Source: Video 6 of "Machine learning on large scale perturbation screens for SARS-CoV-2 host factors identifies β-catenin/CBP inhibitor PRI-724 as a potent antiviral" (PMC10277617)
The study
The authors use machine learning on published screens to predict host genes that SARS-CoV-2 depends on, choose β-catenin, and test PRI-724, a small molecule that disrupts the β-catenin/CBP interaction, on cultured cells infected with coronaviruses or influenza A virus.

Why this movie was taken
It is one of six live-imaging videos of A549-AT cells (human lung adenocarcinoma cells stably expressing ACE2 and TMPRSS2) given 3 µM PRI-724, 1 µM PRI-724 or the solvent DMSO, then infected with SARS-CoV-2 (B.1.617.2) or SARS-CoV-1 (Frankfurt-1) at MOI 0.1. The file has no descriptive caption; from the order in the matching figure this is probably SARS-CoV-1 with DMSO only, but virus and treatment are not certain. Single panel, label-free brightfield, no fluorescent marker. Images were taken hourly for 48 h; the last frame is labelled 48 hpi (hours post infection). No scale bar is visible in the first or last frame.

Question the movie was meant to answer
Does the cell layer change over 48 h after infection under this condition, and if so when and how?

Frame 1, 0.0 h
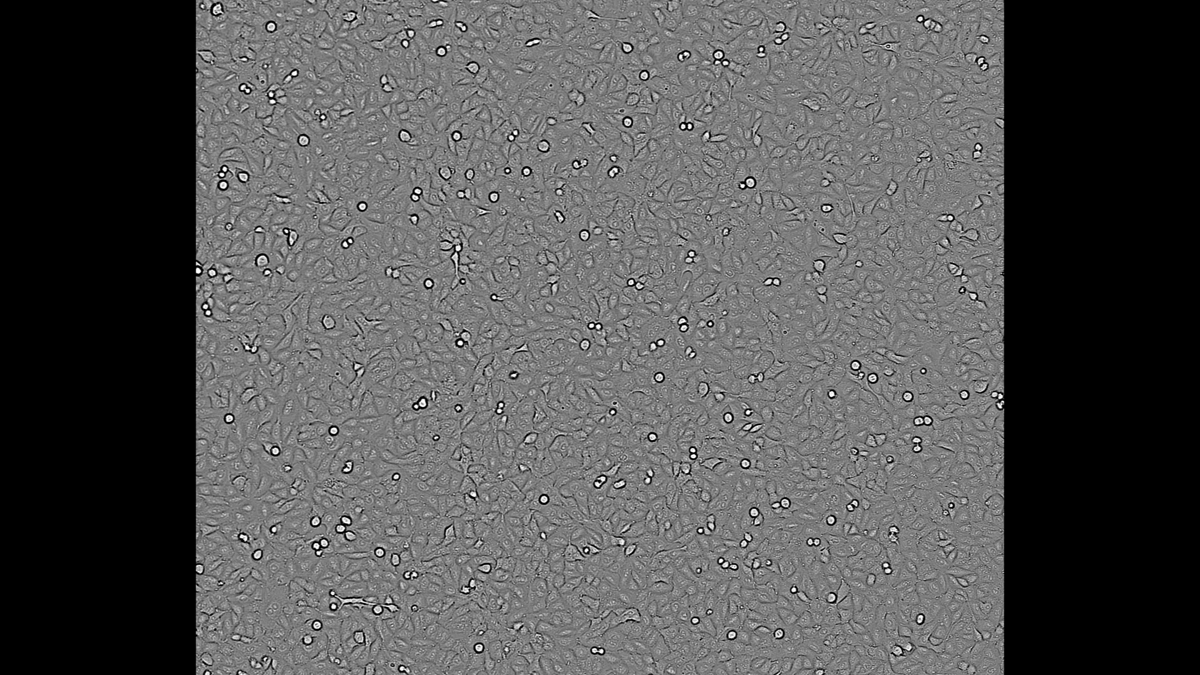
The A549-AT cells are lung adenocarcinoma cells that form a nearly continuous, adherent sheet. Their stably expressed ACE2 and TMPRSS2 make them readily infectable: from other work, the coronavirus spike binds ACE2, TMPRSS2 cleaves it, and the virus fuses at the cell surface, then replicates in the cytoplasm on remodelled membranes. At MOI 0.1 only about one cell in ten should receive virus in the first round, so damage across the sheet would require newly made virions to reach neighbours. The study asks whether blocking the β-catenin/CBP partnership with PRI-724 limits this; if this is the DMSO, SARS-CoV-1 condition, as seems probable, the movie shows infection unopposed by the drug.

At the start the sheet looks healthy. Most cells are well spread and polygonal or slightly elongated, touching their neighbours, and many show an oval nucleus with nucleoli. Scattered, strongly refractile round cells have drawn in from the substrate; paired ones are probably finishing division, while singles could be mitotic, loosely attached or dying, which one unlabelled frame cannot separate. There are no obvious syncytia, plaques or spreading gaps. Infection may already be under way, but its presence cannot be read from shape yet.

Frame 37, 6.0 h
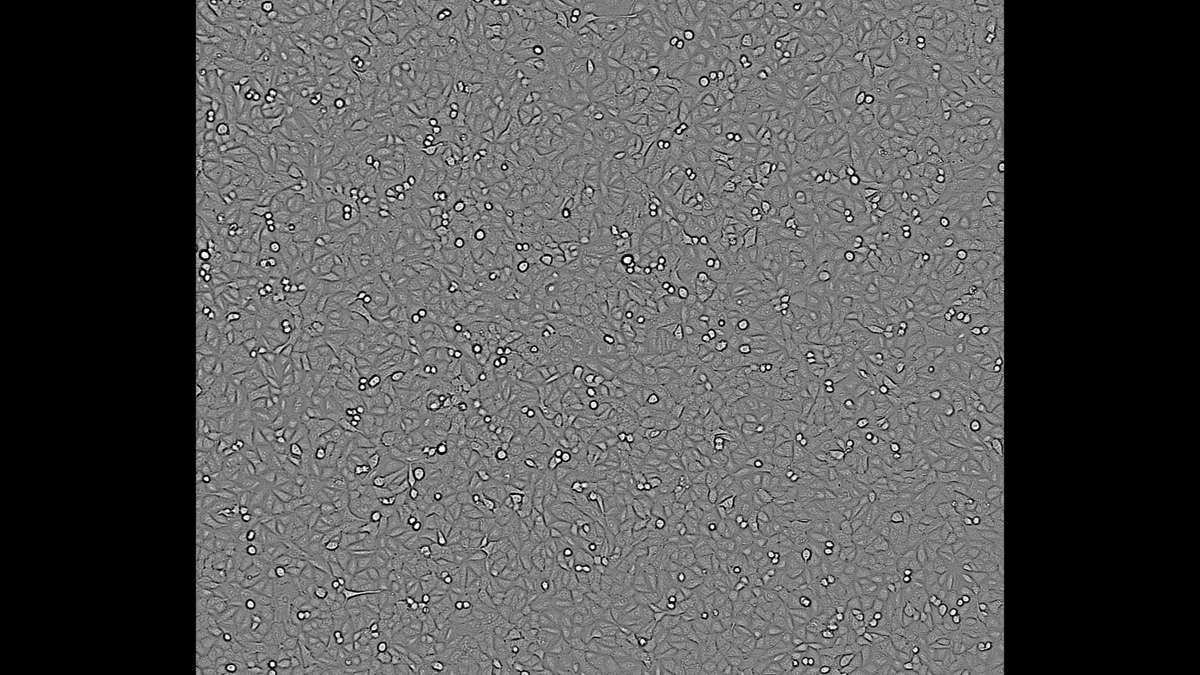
The A549-AT sheet is still proliferating, with no visible virus-induced damage at 6 h. Refractile round cells have become somewhat more numerous, and many now sit in touching pairs. Most do not stay at the same sites from hour to hour while the sheet around them remains closed, which favours brief mitotic rounding, division and respreading over accumulating death. This helps with the earlier ambiguity about the round cells, though some singles may still be loose or dying, and a few shrunken, fragmented cells look like sporadic death. The rise in divisions could reflect recovery from handling or fresh medium, which is a guess.

Flat cells between them keep their contacts and shift shape modestly, with no evident syncytia or spreading gaps. In other cell systems, coronaviruses need several hours to build replication membranes and begin releasing virions, so the few cells infected first are probably still making virus without having lost their shape or adhesion.

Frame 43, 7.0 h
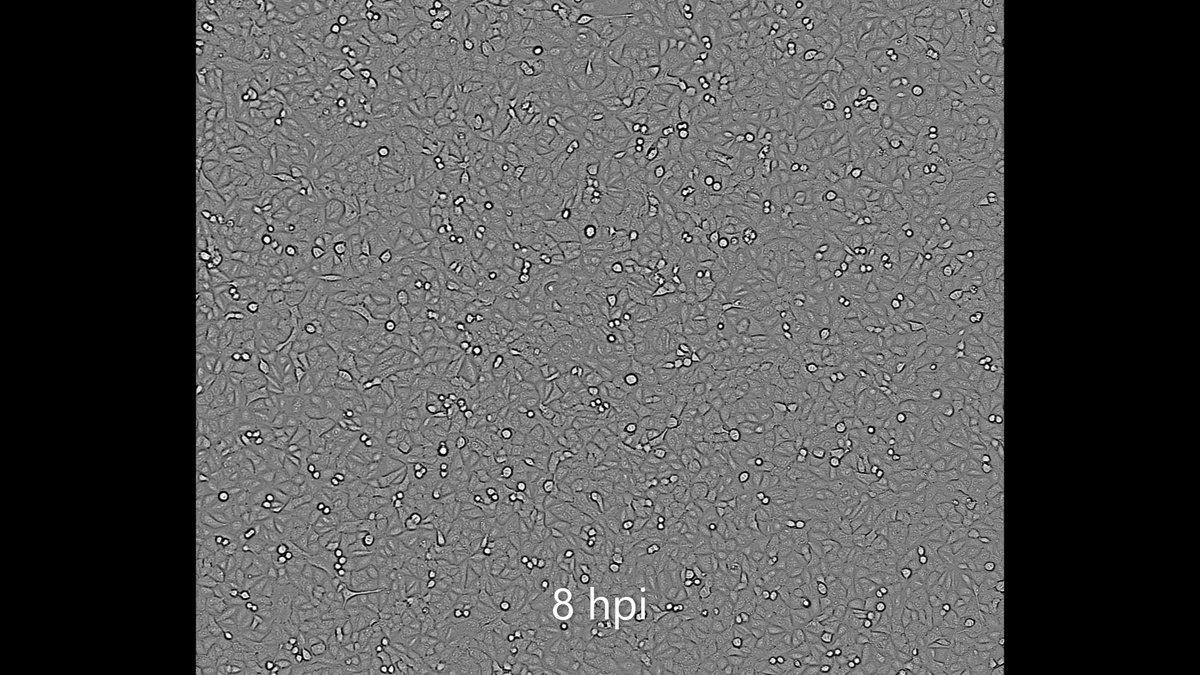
The A549-AT sheet is still dividing and stays closed. Most round cells have changed place or partner within the hour. Several large singles show a dark bar across the middle, consistent with chromosomes lined up at metaphase, and at one site a few large round cells have given way to a tight group of smaller ones, as expected if they divided. Round cells are now near their most numerous, well over half as many again as at the start. The flat cells in between keep their contacts, which supports mitotic turnover rather than virus-driven detachment. A few small, bright singles have stayed put and may be dead or loosely attached, but they do not form an enlarging focus.

No syncytia or gaps have appeared. The first infected cells have probably begun releasing virions, judging from coronavirus cycles in other cells, but any spread to neighbours would still be invisible without a viral marker.

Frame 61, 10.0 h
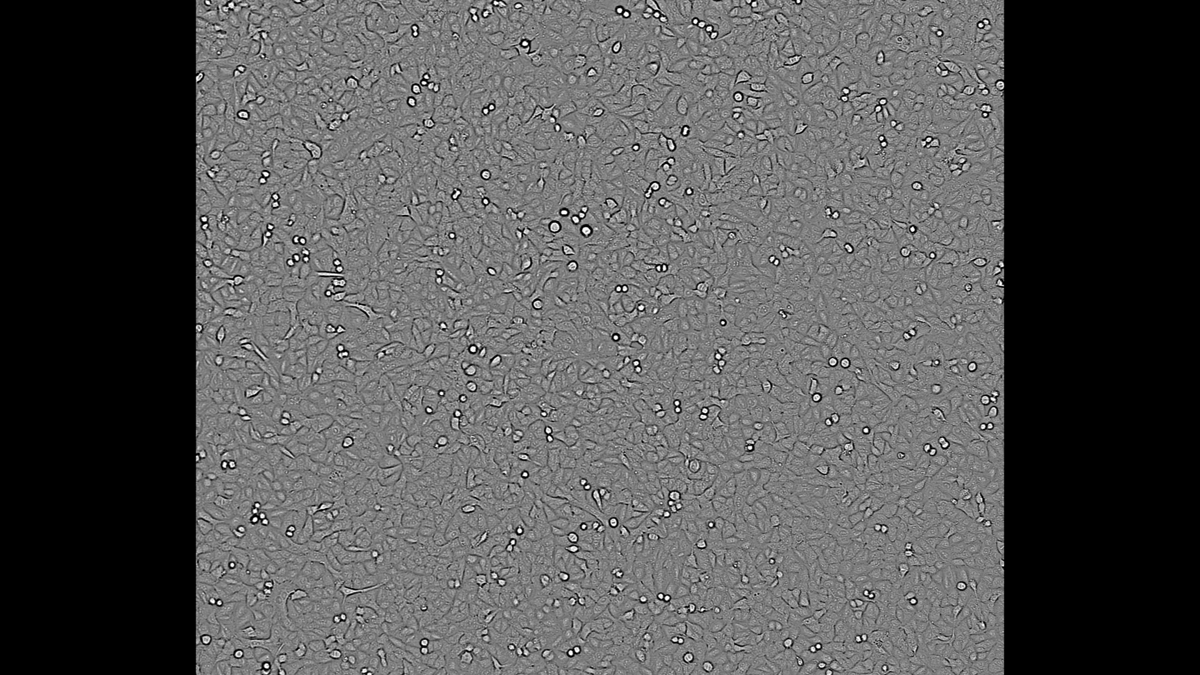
The A549-AT sheet is still closed and its burst of division is easing. Refractile round cells fall by roughly a quarter to two fifths between 7 and 10 h, and the sites they vacate are filled by flat cells rather than gaps, so most have probably divided and respread instead of detaching. A partly synchronous wave may be passing, or crowding may be slowing proliferation. Coronavirus-induced cell-cycle arrest, known from other work (PMC7674852), is a weaker explanation for a change across the whole sheet when few cells should be infected.

A few small, bright singles have held their places for three hours while mitotic pairs came and went around them, which fits dead or loosely attached cells. Some irregular, blebbed cells suggest sporadic apoptosis, but they are scattered, with no spreading focus or syncytium. Second-round infection may be under way, unseen.

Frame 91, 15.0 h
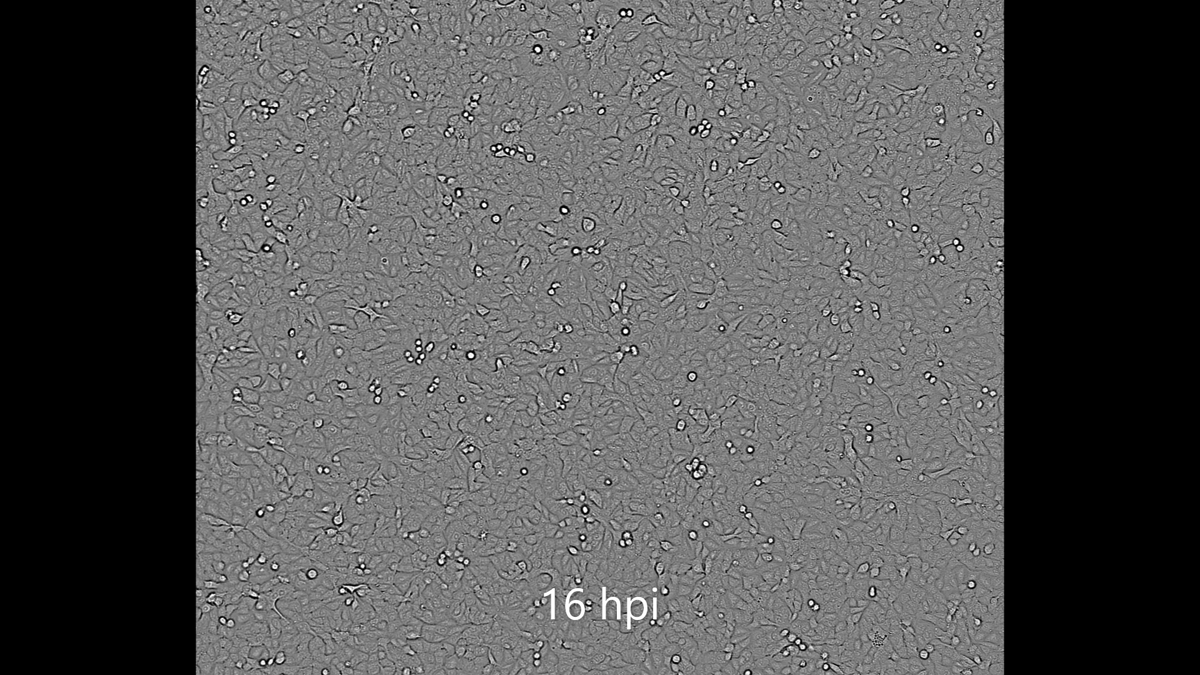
The A549-AT sheet is still renewing itself, and infection has not visibly broken it by about 15 h. Mitotic-looking pairs and short clusters keep appearing and giving way to flat cells, but at a lower rate: round cells go on declining to about 12 or 13 h and then hold steady, close to or below their number at the start. The division burst has therefore passed and a background of mitosis remains. Neighbouring pairs that round up together may be related cells dividing nearly in step.

Some bright singles, by contrast, have held the same spots for all five hours, too long for an ordinary mitosis of about an hour, so they are probably dead or loosely attached. As dividing cells become fewer, these make up a larger share of the round cells. A few spiky, blebbed cells suggest sporadic apoptosis. The flat cells around them keep their contacts, with no clear syncytium or widening gap.

By other coronavirus kinetics, second-round infection is probably under way. Its lack of visible effect could mean slow spread, delayed cytopathic damage, or drug protection if this is not the DMSO well.

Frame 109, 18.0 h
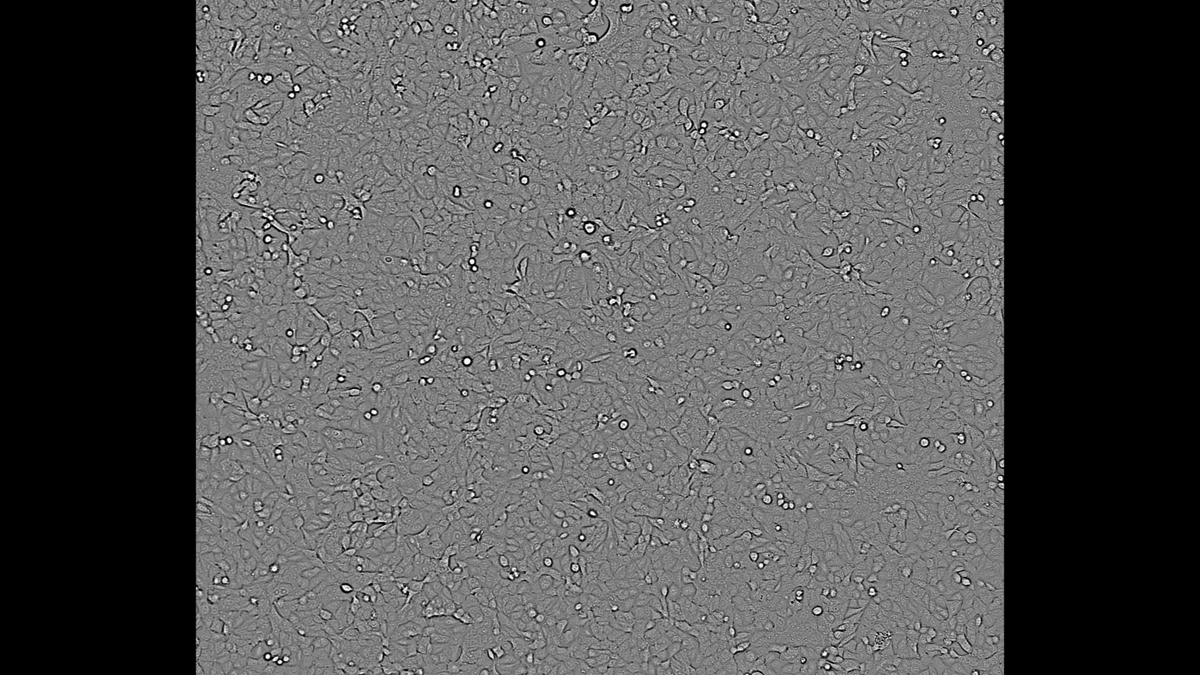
The A549-AT sheet is beginning to change locally, and this is the first plausible sign of virus-driven damage. At one side of the field a flat, finely granular patch with few cell borders spreads from 16 to 18 h, and several nucleus-like discs lie within it, as expected if spike on infected cells is fusing neighbours into a syncytium; without membrane or nuclear markers, thin cells with faint borders could look similar. In other patches, neighbouring flat cells contract into angular, more refractile shapes. One starts as a small cluster at about 16 h and becomes broader and looser by 18 h. Such patchy growth fits virus passing from early infected cells to their neighbours, although crowding or apoptosis remains possible.

The sheet also gives way for the first time: near the upper margin a small bare gap with a smooth, curved rim opens at about 16 h and enlarges by 18 h, beside rounded and fragmented cells. Elsewhere, long cells converge on a point in a radial pattern, perhaps closing around a lost cell or being drawn in by fusion.

Division continues, since paired round cells still come and go, and most of the sheet stays joined.

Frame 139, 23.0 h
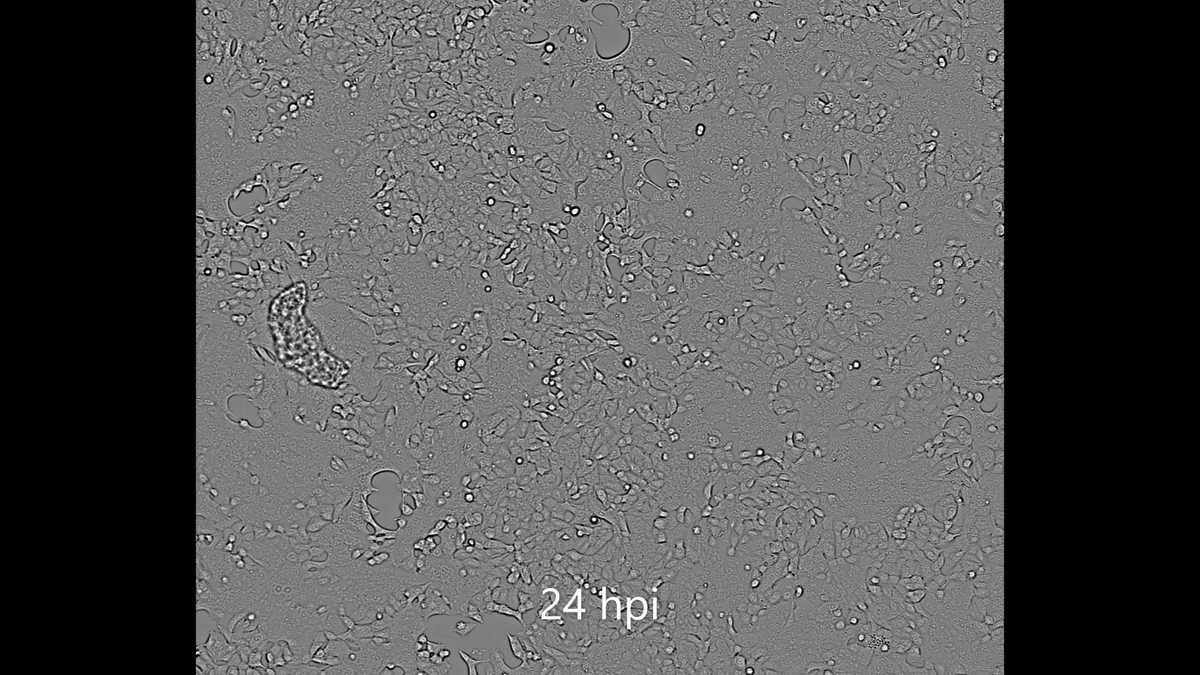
The infected-looking A549-AT sheet is now breaking up quickly, probably by cell fusion followed by tearing. Flat, finely granular expanses with few visible cell borders replace many individual cells, so the share of the field with strong cell outlines falls from about nine tenths at 20 h to three quarters at 23 h, with refractile cells left at their margins. This fits syncytia made when spike on infected cells engages ACE2 on neighbours, helped by TMPRSS2, although extreme thinning could look similar; crowded nucleus-like discs in some expanses favour fusion.

Smooth-edged holes widen beside these areas, one at the lower left from about 19 h becoming lobed; their rounded rims suggest cells or syncytia retracting under cortical tension. One whole piece also lets go: near the lower edge a granular mass draws in on taut arms at 21 h, is compact and thick by 22 h with bare substrate already beside it, and is gone by 23 h from a wider gap that still holds a few separately attached cells. A similar mass lies farther away by then, so a contracted syncytium has probably peeled off and drifted.

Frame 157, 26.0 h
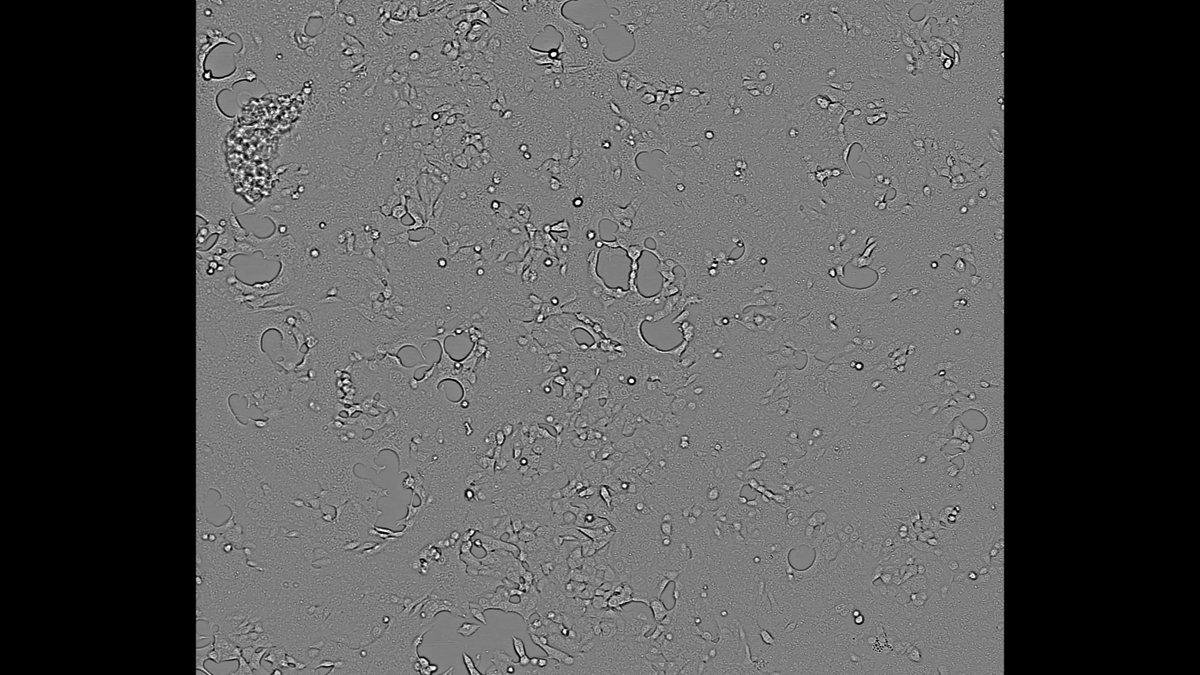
Cell fusion is probably consuming most of the remaining A549-AT sheet. Bordered cells are reduced to shrinking islands, from about three quarters of the field at 23 h to half at 26 h, while the flat granular expanses between them join up. Because holes make up less than two per cent of the field, these cells lose their outlines without leaving bare substrate, so fusion explains the change better than detachment, though extreme thinning remains possible and nuclei cannot be counted reliably.

Tearing accelerates after 24 h: by 25 h several rounded holes have opened among the central islands, and most widen by 26 h. Their smooth, concave rims, and the strand of cells stretched between two neighbouring holes, suggest actomyosin tension pulling on weakened adhesions. The older lobed hole enlarges until 25 h, then changes little as part of its rim becomes fainter, perhaps because the edge is relaxing or flattening.

The granular mass moves and turns each hour, confirming that it has detached.

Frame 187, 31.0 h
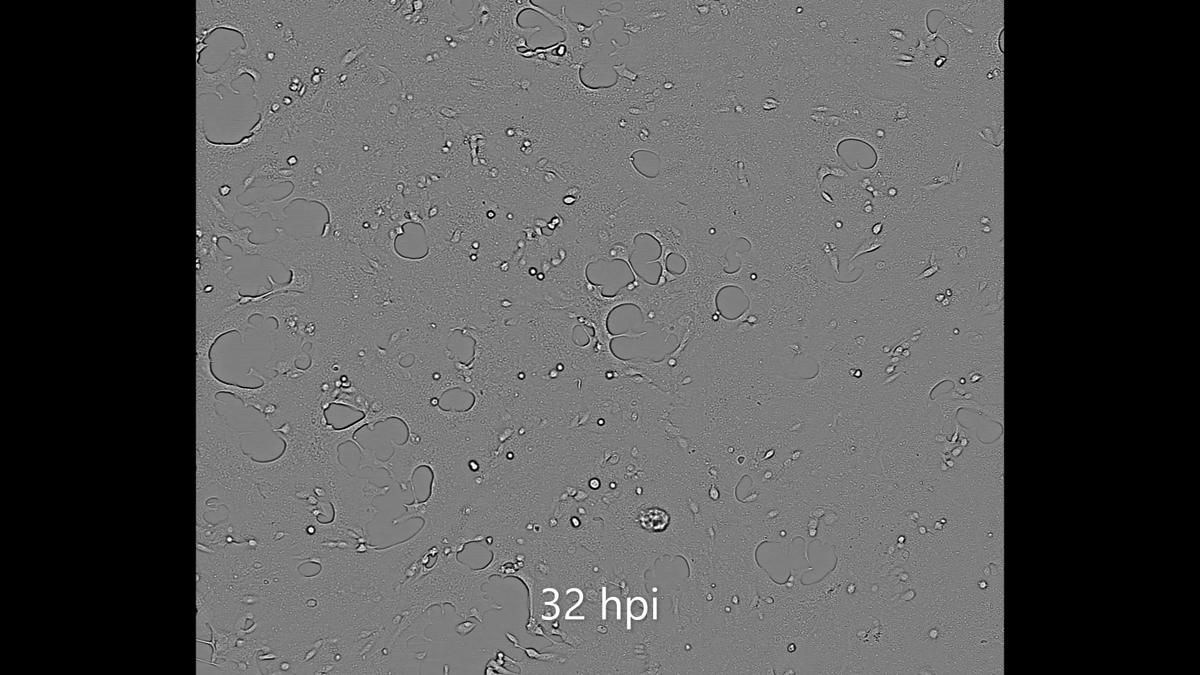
Cell fusion has probably incorporated most of the remaining A549-AT cells, so by 31 h the layer looks largely syncytial. The area with strong cell outlines falls from about half the field at 26 h to about a third by 29 h, leaving scattered spindle-shaped and round cells. Granular, flat cytoplasm rather than bare substrate occupies most of their former area, with holes only about 5% of the field, which favours fusion over wholesale detachment. Loss then nearly stops, probably because few unfused neighbours remain; the survivors may express less ACE2 or may be dying.

The layer still remodels its edges. Most holes widen and new ones open, yet one small hole left of centre shrinks to a remnant by 31 h and a narrow gap beside it closes, so some cytoplasm can probably still respread. A strand that projects into a larger central hole from about 29 to 30 h has a different origin: from 30 to 31 h its tip stays put while the rim at its base draws back, so it is more likely a tether left behind by retraction than an advancing lamella.

A compact granular clump appears only at 31 h without a visible local collapse, so it probably drifted in.

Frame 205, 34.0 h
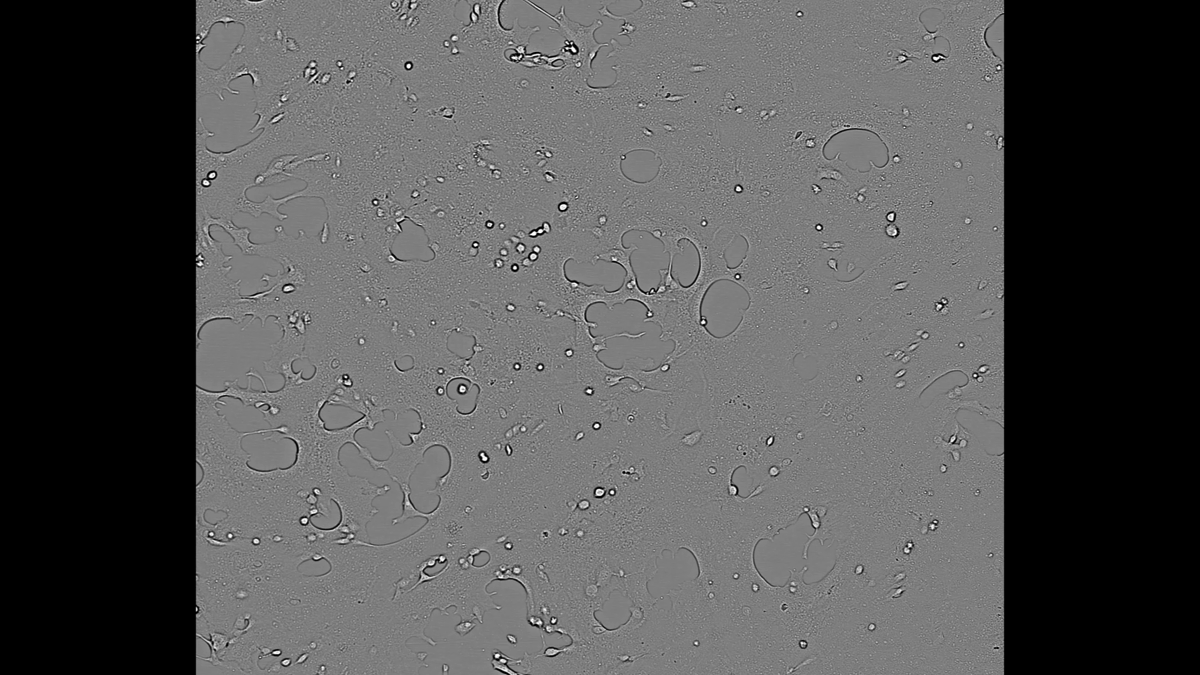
The probable syncytial layer is still adherent but under tension, and its holes are mostly widening. The central group nearly doubles in area from 31 to 34 h, with most of the gain before 33 h, and holes on either side also grow, as expected if contraction pulls weakened adhesions free. The strand in the central hole lengthens too, but its tip stays in place while its base withdraws with the rim, so it records retraction and not a bridge being rebuilt.

One small hole near the lower margin, by contrast, becomes smaller over the interval. Cytoplasm may be respreading there, or wider neighbouring holes may be pushing or pulling it closed. Retraction thus dominates while some edges still advance, which is compatible with a partly living cytoskeleton but does not prove it.

Some unfused spindle cells in the upper-central cluster round up by 33 to 34 h; with few neighbours left, death or loosened adhesion seems likelier than mitosis, though brightfield cannot decide. The granular clump moves hourly and is gone by 34 h, leaving no hole, so it was floating debris or a detached syncytium.

